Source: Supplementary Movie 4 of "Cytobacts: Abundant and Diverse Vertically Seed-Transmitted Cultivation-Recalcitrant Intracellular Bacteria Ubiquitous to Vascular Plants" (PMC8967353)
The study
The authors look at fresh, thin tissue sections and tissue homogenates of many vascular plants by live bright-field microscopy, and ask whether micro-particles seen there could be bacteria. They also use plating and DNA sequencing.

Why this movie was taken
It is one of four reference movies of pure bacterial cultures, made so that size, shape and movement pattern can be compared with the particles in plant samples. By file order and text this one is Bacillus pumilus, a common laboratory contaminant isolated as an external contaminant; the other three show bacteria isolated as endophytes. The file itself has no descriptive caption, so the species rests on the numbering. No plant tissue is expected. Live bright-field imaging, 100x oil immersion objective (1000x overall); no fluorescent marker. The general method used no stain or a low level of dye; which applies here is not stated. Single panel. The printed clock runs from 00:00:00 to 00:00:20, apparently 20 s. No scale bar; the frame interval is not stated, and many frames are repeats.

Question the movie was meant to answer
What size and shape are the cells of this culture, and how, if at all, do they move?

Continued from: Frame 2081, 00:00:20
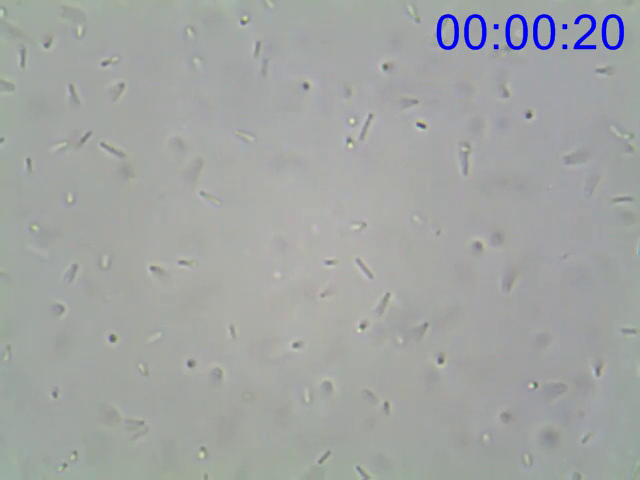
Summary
The culture is a suspension of stiff, mostly single rods, probably *Bacillus pumilus* if the file numbering holds. Throughout, thermal jostling tilts and turns cells individually while a slow shared flow carries them in one direction, about 0.1–0.2 of a rod length per second. Beyond that flow, cells scatter as diffusion predicts, by about a fifth of a length in 1 s. Compact bodies that open into rods, as at 5 s, show that some are vegetative cells seen nearly end-on.

One rod behaves differently. From about 6.5 to 8.5 s it swings through large angles within tenths of a second, then travels about two and a half lengths in under 3 s. Near 12 s it turns by roughly 100 degrees and backs off nearly one length in half a second.

From about 9.5 s, cells across the field change contrast in a shared order, and by 14 s few remain sharp. Around 17 s the same rod and bodies return in reverse, so the focal plane moved away and back. Two compact bodies and many fine specks stay exactly in place while neighbours drift, marking a probable glass surface with liquid flowing past. By 18–20 s the focal plane is back among many rods. No growth or completed division is visible.

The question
The movie answers this partly. Shape is clear: straight, mostly single rods, roughly three to five times longer than wide when side-on, best seen at 0, 6 and 11 s. Compact outlines include tilted rods and perhaps spores. Absolute size cannot be measured without a scale bar.

Movement is fairly clear for most cells: passive flow plus diffusion and thermal turning, with no swimming runs. The 0–9 s frames show this best; 15–17 s tell little about swimming. At least one cell was probably weakly motile, so the culture is largely, not strictly, non-swimming. Species identity remains unanswered.

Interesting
1. One restless cell among passive ones. Its turning and directed travel far exceed its neighbours', so active flagella are likely, though tethering or collision could contribute. Mixed populations are known: about 20% of *B. subtilis* cells swam at 28°C, averaging 16 µm/s (PMC9069135), and about 70% of wild-type *B. pumilus* BA06 cells carried flagella (PMC6492404). Flagellar staining, soft-agar assays, imaging at several growth stages and sequencing could test whether the rest can swim.

2. Round bodies that stay compact. The short oval at 12–13 s, probably the same body that reopens at 20 s, keeps about half a rod length both times. It could be a free spore, which would mean part of the culture had sporulated, or a short rod. Confidence is low, because brightness reverses with focus. Phase contrast, spore staining and heat-resistant colony counts could distinguish them.

3. Bodies fixed near the sparse layer (14–18 s). They may be cells stuck to glass by one pole, an early step toward surface growth, or debris like the specks around them. Attachment is probable; their identity is uncertain. Z-stacks, gentle flow and a membrane or DNA dye could test both.

